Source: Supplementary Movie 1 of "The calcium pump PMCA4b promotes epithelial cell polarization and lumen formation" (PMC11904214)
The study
The authors change the level or the trafficking of the calcium pump PMCA4b in MCF-7 human luminal breast cancer cells, by silencing, overexpression or an endocytosis-defective mutant, and examine cell organisation and vesicle traffic.

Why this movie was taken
It is the live version of a wheat germ agglutinin (WGA) uptake assay, in living MCF-7 cells stably overexpressing wild-type GFP-PMCA4b. Green is GFP-PMCA4b. Red is WGA, a lectin that binds sugars on surface proteins and can be internalised into endosomes. Cells had WGA for 10 min, were washed, and were kept at 37 °C for 20 min before filming. Single panel, both channels merged; spinning disc confocal, 40x objective. The printed clock (min:s) runs from 00:00 to 24:45 over 76 frames, about 20 s apart; zero is the start of filming, not of WGA addition. The scale bar length is not stated. Other movies show silenced and mutant cells.

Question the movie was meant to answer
Where are the WGA and GFP-PMCA4b signals in these cells, and how do they move, if at all, over about 25 min?

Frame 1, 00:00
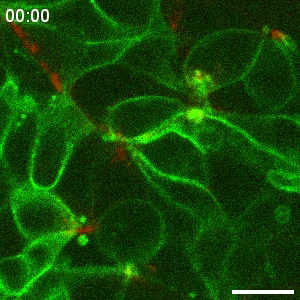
These MCF-7 cells form a packed epithelial sheet, and each outlines itself with GFP-PMCA4b, a pump that uses ATP to export calcium across the plasma membrane. The pump is a membrane-spanning protein, so its place at the surface depends on delivery, endocytosis and recycling. WGA binds sialic acid and N-acetylglucosamine on surface glycoproteins; endocytosis can then carry it into early endosomes, and from there back to the surface or on to lysosomes. The experiment asks where a pulse of labelled glycoprotein goes, and whether the pump shares its compartments.

About half an hour after WGA was added, most pump is at the plasma membrane, especially along cell-cell contacts, while most cell interiors are dim. Outline brightness differs between neighbours, probably reflecting unequal expression. WGA is not spread evenly around the cells: it sits in patches along a few borders and where several cells meet. Both signals coincide in a compact body at one such meeting point, and a granular cluster lies just beside it, at the edge of a neighbouring cell. These could be clustered endosomes, or folded membrane around a small space between cells; overlap in one optical plane cannot separate these. Movement should help.

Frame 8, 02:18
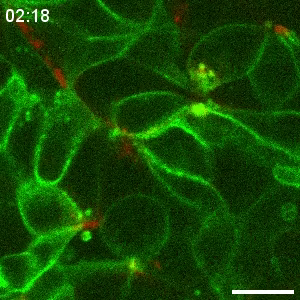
The cell above the bright meeting point holds PMCA4b in what now looks like a group of small vesicles: its granular cluster has resolved into separate spots with WGA among them. Below them a faint rim of pump encloses a slightly dimmer centre. The outer side of this rim runs on into the cell's own outline and carries a thin line of WGA, so it is probably, at least in part, plasma membrane at the cell's narrow corner rather than the wall of one large vesicle. The spots above it could be clustered endosomes, although microvilli or folds seen end-on are not excluded. They shift slightly but stay together, as tethered or crowded endosomes might. The strand of PMCA4b joining this cluster to the contact below thins over the two minutes, while a diffuse bridge of WGA between them remains; this suggests that the pump-rich part of that membrane moved or left the plane, not that the two places separated.

Elsewhere, the pump stays on the cell borders and WGA keeps its patches; the compact body holding both remains at its junction. The junctions keep their distances from one another while the field drifts, so this is not migration. Any exchange between surface and interior is therefore too slow, or too balanced, to see here.

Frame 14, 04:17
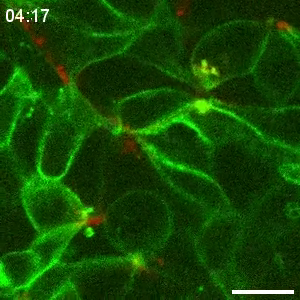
The pump and WGA remain together in the granular cluster above the bright junction, where the individual spots rearrange over seconds to minutes but none visibly leaves. A dim-centred rim of PMCA4b persists at the cluster's lower edge, while spots carrying both markers sit above it. Jostling without departure would suit endosomes held in a crowded group, where pump and WGA-bound glycoproteins could be sorted back to the surface or onward; folded surface membrane still cannot be excluded.

At the lower-left junction, a small PMCA4b-bearing body beside the WGA patch changes from a round spot to an elongated form that appears continuous with the cell edge, while its rounder neighbour stays put. This is probably flexible surface membrane, such as a bleb or protrusion, although a vesicle touching the membrane would look similar.

Elsewhere, PMCA4b keeps its place along the contacts, and the compact double-labelled body does not disperse, so there is still no visible net transfer of pump from surface to interior.

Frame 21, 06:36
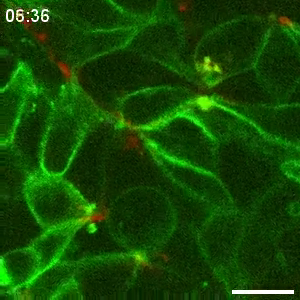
The sheet holds both markers in nearly steady positions: after allowing for the shared drift, PMCA4b stays along the same contacts and WGA keeps its patches. The granular cluster still carries both markers, with its PMCA4b-rimmed, dim-centred part at the lower edge. Its spots shift slightly, but none is seen to leave or arrive. If these are endosomes, they are probably confined, and recycling through carriers too small or fast for this sampling could continue unseen.

The separation of the markers elsewhere is also informative. Many pump-rich contacts carry little WGA, while some border patches carry WGA with little pump. Lectin from the medium probably reaches exposed membrane and open gaps more easily than tightly apposed lateral membranes; unequal pump expression and sugar coats could add to this. WGA-only patches therefore need not be endosomes.

At the lower-left junction, the small PMCA4b-bearing body remains joined to the cell edge, which modestly favours a surface protrusion, while its round neighbour persists.

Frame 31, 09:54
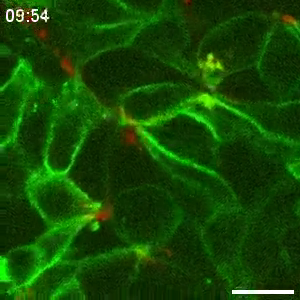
The cells around the central meeting point begin to gather WGA there. Until about 08:00 WGA forms separate small spots and short streaks spread around this junction; by 09:54 the ones in and beside the neighbouring low-pump cell are closer together and brighter, still with almost no PMCA4b on the main patch. If these are endosomes, they may be collecting near the junction, and their lack of pump may simply reflect low expression in that cell; glycoprotein clustering on the surface, or a patch coming into the plane, would look similar.

At the upper junction, the cluster and compact body still carry both markers. The cluster's dim centre is now deeper and its PMCA4b rim stands out more clearly than at 06:36, with the outer side continuing into the cell outline. Faint pump signal again bridges the gap to the contact below, so the earlier thinning was not a lasting separation. Several outlines look softer, but the recording itself has become smoother, so this is not evidence of membrane change.

PMCA4b spots also become clearer inside the tapered cell at left, without WGA. These could be pump-bearing vesicles or apical folds entering the plane. Most pump remains at the contacts, so no net internalisation is evident.

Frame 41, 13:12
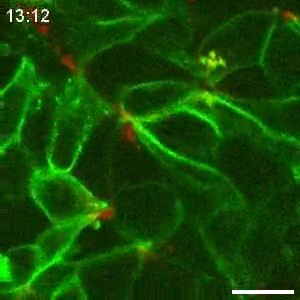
The cells at the central meeting point continue to draw WGA into one bright patch: its strongly labelled area grows about 1.7-fold in these three minutes, while the loose spots and streaks around it fade. This would fit endosomes or surface glycoproteins clustering at the junction, though a shift of the imaged plane toward an existing patch could add to it. The junction has also started to move relative to its neighbours, toward the lower-left one, and the tapered cell beside it is becoming slimmer, so the cells are changing shape and not only drifting.

The tapered cell now shows PMCA4b as a row of beads along both its side membranes, where the signal was a smoother line; the change builds from about 11:30 and lasts, while the contact at its narrow end stays continuous. The pump there could be in membrane folds, in clusters within the membrane, or in vesicles just beneath it. The beads carry no visible WGA, so they give no sign of a shared uptake route.

In the upper cluster, the PMCA4b rim has dimmed but the dim centre and its lower edge remain, and WGA still lines that edge. The structure has therefore not collapsed; less of its pump-bearing membrane lies in the plane. The spots carrying both markers remain grouped above it. Pump still dominates the contacts.

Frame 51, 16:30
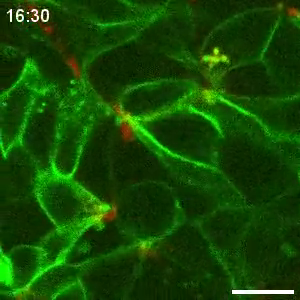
The cells meeting at the central junction finish gathering much of their WGA into one compact, bright patch, which changes little in outline from here; this is a lasting change, not a fluctuation. The tapered cell narrows further over the same minutes, by about a seventh, and the central and lower-left junctions approach each other. Contact remodelling might therefore be bringing the labelled membrane together, although the movie does not show which change drives the other.

The cell above the upper junction keeps its double-labelled spots together, now as a short row with one spot above it. Below them the dim centre persists, bounded by PMCA4b and WGA that taper down to the contact as a cone. This is probably the cell's own narrow corner, with its membrane sloping through the plane, and the spots sit inside or on it; crowded endosomes still fit the mobile spots.

At the lower-left junction, the round PMCA4b body beside the WGA patch has become a small, lobed bump touching the cell edge, with faint WGA, as a bleb shrinking back might; a second, dimmer round body becomes distinct in the space below it. In these cells PMCA4b also covers broader bands where two cells overlap, more likely sloping membrane in the plane than internalisation. The tapered cell's beads persist without visible WGA.

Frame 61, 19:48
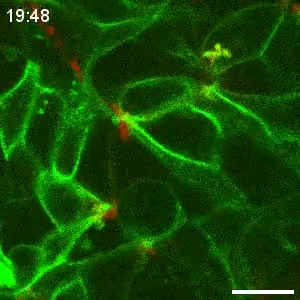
The oval cell between the two bright junctions changes its outline at the end facing the upper junction: from about 16:50, the pointed corner is closed off by a PMCA4b border, which by 18:09 has become a broad, rounded band, and its lower contact also widens. The cell could be rounding as cortical tension shifts, but a sloping lateral membrane entering the plane would look the same. The second reading has support, because the round cell's upper edge fades again while a curved border sharpens beside the tapered cell. That tapered cell's side beads now blend back toward a smoother line, most clearly on the side facing the central junction, so they were probably ruffled membrane in section rather than a lasting vesicle population.

The cell at the lower-left junction gathers its WGA as well: the loose spots just inside it draw into a second patch lying along the original streak. PMCA4b is strong at the same corner, so here, unlike in the low-pump cell at the central junction, clustered label and pump share a small region. Clustering endosomes would do this, as would folded membrane at the corner.

The upper double-labelled spots hold their row-and-top arrangement for most of the interval, then tilt slightly, as if tethered or connected rather than moving independently. The cone beneath them becomes slimmer, still with its dim centre. PMCA4b keeps its contacts, with no visible net uptake.

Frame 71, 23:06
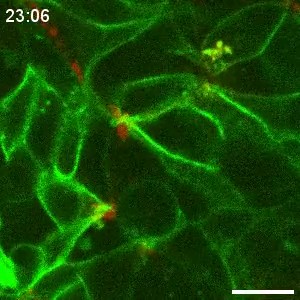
The cell at the lower-left junction completes a dense WGA cluster: the patch formed from its inner spots now fills in beside the original streak, and the strongly labelled area grows by about a quarter during the interval. The round cell's lower junction and the compact body at the upper junction lose WGA over the same minutes, and the compact body breaks up into a few small spots as its pump signal dims. Gains at some junctions and losses at others could be membrane clustering and dispersing, but a slight tilt of the plane across the sheet would give part of this pattern.

Below the upper double-labelled spots, the dim centre and its rim persist; the rim becomes somewhat brighter on its inner side and looks like a small loop, whose outer side is still the cell's own outline. Changing membrane in the plane explains this more simply than a newly formed compartment. The spots spread slightly but none leaves.

In the tapered cell, PMCA4b grains at the broad end give way to short streaks, then a faint line crossing it. Ridges or folds on sloping surface membrane fit this better than vesicles. The neighbour to its left is a better vesicle candidate: it keeps two small PMCA4b spots clear of its borders, with a distinct WGA spot lying against them, as neighbouring endosomes might. Most pump stays at the contacts, so net internalisation is still not evident.

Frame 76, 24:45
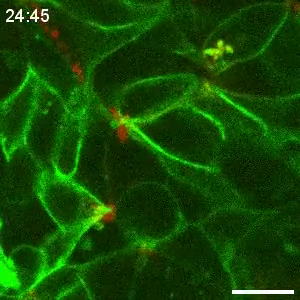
The sheet ends the movie with most PMCA4b still on the cell contacts, but with its WGA more concentrated than at the start: the central and lower-left junctions now hold compact, bright patches where separate spots lay before, and the compact body at the upper junction has faded. The steadiness of the pump does not mean it is immobile, because balanced endocytosis and recycling would look the same without photobleaching or a surface-only label.

The upper double-labelled spots barely move, and the dim-centred membrane beneath them persists. Pump and WGA therefore stay together here for the whole recording, which would fit a shared endosome cluster loaded before filming, lying in the cell's narrow corner, but membrane folds remain possible. In the cell left of the tapered one, the small PMCA4b spots shift and dim while the WGA spot stays clearly visible between them. They may be endosomes, but the two markers lie side by side rather than coinciding, so a shared compartment is not shown.

The line across the tapered cell dissolves back into grains, as ruffled membrane near the focal plane would. Along the upper-left border, WGA keeps its chain of separate beads and short segments, unchanged in kind since the start, which could be clustered surface glycoprotein or vesicles.

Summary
PMCA4b exports calcium at the plasma membrane, and its surface level depends on delivery, endocytosis and recycling. WGA marks surface glycoproteins and whatever membrane carries them inward. Through the movie these MCF-7 cells keep most pump on their contacts, while WGA stays at borders and junctions, in many places with little pump.

WGA does not stay evenly patched. At the central junction, separate spots and streaks draw into one compact, bright patch, mainly between about 08:15 and 16:30. At the lower-left junction, loose spots join the original streak, mainly from 16:30 to 23:06. The compact double-labelled body at the upper junction fades and breaks into small spots. Meanwhile the tapered cell loses about a third of its width, mostly between 09:54 and 16:30, and the central junction shifts relative to its neighbours. The field drifts as a unit only for about the first seven minutes.

A group of spots carrying both markers stays together in the cell above the upper junction. It goes from a granular cluster at 00:00 to a row with one spot above it by 16:30. The dim-centred rim below it persists throughout, brighter before 10:00 than after, and its outer side continues into the cell outline. The tapered cell's side membranes look beaded around 13:12, then smoother. Focus changes, and smoothing of the recording between about 05:00 and 18:00, limit how much fine texture can be called membrane remodelling.

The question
The movie answers this partly. It shows location clearly: PMCA4b lies mainly on cell contacts and WGA at borders and junctions, as at 00:00 and 24:45. They overlap mainly in the upper cluster, the compact body, the lower-left corner and parts of several contacts. Spots rearrange and cluster locally, but none is seen travelling between surface and interior.

It does not show whether the double-labelled spots are endosomes or folded surface membrane, nor how fast the pump cycles. In other cells PMCA4b has an internalisation signal in its tail (PMC8002435), and internalised pump reaches endosomes and lysosomes (PMC7290426), so vesicles holding pump are plausible. Uptake before filming was missed, frames 20 s apart could miss fast carriers, and one plane cannot follow vesicles in depth. In the companion movies, silenced cells show WGA along outlines and in scattered interior spots, and endocytosis-defective cells hold large interior WGA bodies, many with little pump. One field per condition suggests a difference but cannot establish what PMCA4b does to trafficking.

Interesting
First, WGA condenses at the central and lower-left junctions while junctions and cell widths change. Endosomes could be gathering near these junctions, surface glycoprotein could be clustering, or a tilting plane could be bringing patches into view, since other junctions dim. Confidence is high in the compaction seen in this plane, low in its cause. Z-stacks over time with Rab5, Rab11 and LAMP1 markers, plus a surface-only quench, would separate these.

Second, the upper double-labelled spots stay grouped for about 25 min, above a membrane that is probably the cell's own corner. They could be tethered recycling or late endosomes, or membrane folds. Confidence is high in the persistence, low in the identity. The same markers and an acid wash would test it.

Third, two round PMCA4b-bearing bodies flank the lower-left WGA patch at 00:00. One joins the cell edge by about 03:00; the other, which also carries faint WGA, shrinks to a lobed bump against the edge by about 15:00 and is still there at 24:45. They could be blebs being retracted, though partial loss from the plane is possible. Confidence is low to moderate. Faster volume imaging with an actin marker and myosin inhibition would test this.

